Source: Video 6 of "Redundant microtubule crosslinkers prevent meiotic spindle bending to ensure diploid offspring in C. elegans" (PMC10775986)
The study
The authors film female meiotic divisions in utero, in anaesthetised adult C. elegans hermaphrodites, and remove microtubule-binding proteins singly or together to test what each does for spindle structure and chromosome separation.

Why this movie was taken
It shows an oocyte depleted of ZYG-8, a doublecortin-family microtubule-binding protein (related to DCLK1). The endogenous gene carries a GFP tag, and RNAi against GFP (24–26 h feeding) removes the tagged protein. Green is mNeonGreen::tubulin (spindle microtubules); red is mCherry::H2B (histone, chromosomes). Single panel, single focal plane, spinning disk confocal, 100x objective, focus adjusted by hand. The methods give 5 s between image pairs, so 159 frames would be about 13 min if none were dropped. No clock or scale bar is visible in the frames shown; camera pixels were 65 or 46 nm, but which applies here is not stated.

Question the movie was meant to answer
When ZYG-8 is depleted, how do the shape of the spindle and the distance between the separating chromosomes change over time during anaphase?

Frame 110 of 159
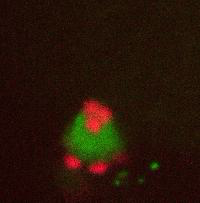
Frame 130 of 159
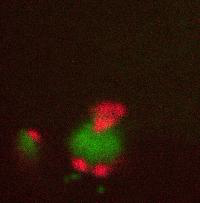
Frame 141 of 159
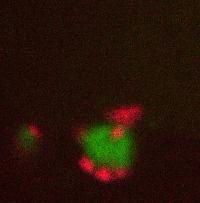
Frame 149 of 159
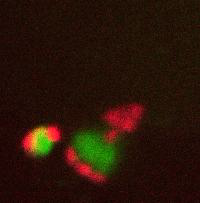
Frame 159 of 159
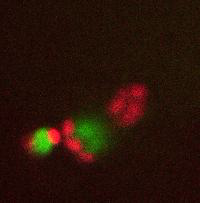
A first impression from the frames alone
The late gap may mark a second polar body forming around the lower set and the whole tubulin remnant. Seen: from about frame 127 the upper set sits outside the tubulin, and by 154-159 a tubulin-poor gap separates them. The remnant stays tightly against the lower set, so the final object is an H2B cap on a small tubulin ball. The notes say a newly extruded polar body in the study's control oocyte looks like this. Much of the tubulin mass also seems to lie at or beyond the line where the cytoplasmic tubulin haze ends. Inference: the oocyte may be pinching off the lower set together with nearly all of a spindle too short to span the cleavage site. The late gain in chromosome distance would then partly report extrusion rather than anaphase B. One-sided microtubule disassembly or a focal change could give the same picture, and no membrane is visible.

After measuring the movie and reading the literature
Late spindle remnant resembles a forming polar body
In one worm egg lacking the microtubule protein ZYG-8, the leftover spindle stays with the outer chromosome set and may be on its way into a polar body, but no membrane was filmed and none of three other ZYG-8-loss movies ends the same way.

Not testable here: there is no membrane or ring marker, no z-stack, and the movie stops before scission. The substitute test, position against the cytoplasmic haze, gives a split answer. Whether a second polar body is forming therefore cannot be told.

What is seen, in one of one oocyte, is sound. The chromosome sets move apart from 45 px (frame 95) to 62 px (frame 159), with small reversals, while the centre of the tubulin shifts from 0.6 to 0.3 of the way from outer to inner set. By frames 122-127 the inner set has mostly left the tubulin, and at 152-159 a tubulin-poor gap of 15-19 px separates them. The rest of the spindle is a ball capped by the outer set.

On the right flank the haze edge passes from mid-spindle (104-121) to beyond 0.98-1.00 of the tubulin (134-150). The left flank disagrees or cannot be fitted, and at 152-159 both flanks put almost none outside, with diffuse edges. A single-line fit also fails as a timing test, since it already gives 0.91 outside at 50-54.

A neighbouring H2B-capped tubulin ball looks like a first polar body. With no tubulin regrowth around the retained set, unlike control S1 after its division, and a reviewer's remark that Videos 6 and 7 largely show meiosis II, meiosis II is likely but inferred. I give about 50% that a polar body is starting around the outer set and remnant, and 35% to plain midzone disassembly.

The claim that late separation partly measures extrusion is not supported: as the gap opens, 149 to 152, distance stays flat (59.2 to 58.6 px). Tubulin area drops by a third and a chromatin lobe disappears then, so refocusing or rotation probably helps to make the gap abrupt.

The final ball and gap recur in 0 of 3 other ZYG-8-loss movies (S7, S9, S10). Two of three, S7 and S10, show a weaker outward bias by eye, with contact to the inner set kept; S9 ends with tubulin spanning both sets. Control S1 keeps its midzone central (0.46-0.49), though one flank reached 0.71 outside.

Fig 4C shows a similar gap without comment; Fig 2G scores polar bodies only for other genotypes. Figs 5 and 7 were not opened. The nearest opened paper on extrusion, PMC7571700, already shows polar bodies forming around abnormal worm spindles. What is left as new is one oocyte whose midzone ends on one side; cause and mechanism are untested.

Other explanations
1. Midzone disassembly leaving a remnant near the outer set, not yet packed in a polar body (35%). For: tubulin area falls overall from 2459 (98) to 794 px (158), and distance does not jump; Fig 4C shows the inner set outside fading tubulin, which there also separates from the outer set. Against: area is not monotonic (1544 at 125, 1801 at 140), and the remnant rounds up beyond the right-flank haze edge. It can act together with the best explanation.
2. Focus or rotation makes the gap (10% as whole cause; very likely a contributor to its abruptness). For: lobe loss, area drop and reduced upper-set sharpness at 149-159. Against: the outward shift is largely made by 122-125, before this.
3. Extrusion starts and then fails (5%). Cannot be judged by frame 159; failures are scored for other genotypes in Fig 2G.
4. Extrusion drives the late distance gain: not supported, see above.

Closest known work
PMC10775986 (source; passages and Figs 2, 4, 6 opened): same depletion; Fig 4C shows a similar gap. Not stated there in what I read: where the remnant goes.
PMC7571700 (opened at passages), nearest on extrusion: klp-18 oocytes, without a bipolar spindle or chromosome segregation, retain chromosomes in a meiosis I polar body in 17 of 20. Same: extrusion around an abnormal spindle. Differs: gene, meiosis I, membrane marker used, midzone fate not the subject.
PMC11398696 (opened at passages): same gene; metaphase spindle instability, and polar body reincorporation in monopolar spindles; no late anaphase extrusion in the passages read.
PMC10569601 (opened at passages): microtubules oppose cortical ingression in meiosis I; no ZYG-8 or midzone partition in the passages read.
PMC7760350: search opening only.
Left as new: one oocyte in which nearly all midzone tubulin ends beside the outer set after ZYG-8 depletion.

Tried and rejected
Single-line haze edge: 0.91 outside already at frames 50-54 and reversed at 152-159; not used as the main test. Flank-by-flank edges: many S6 left-flank, S7 and S9 fits are width-limited or the two sides disagree, so outside fractions are not compared across movies; the S1 flanks range from 0.02 to 0.71. Jump in distance when the gap opens: looked for, not found. S7 and S10 were compared by eye only. Pixel size unknown, so no micrometres. Earlier wording of continuous tubulin loss and smooth separation was too strong and is corrected. Interpretation lowered from partly supported to cannot tell because the edge test is split.

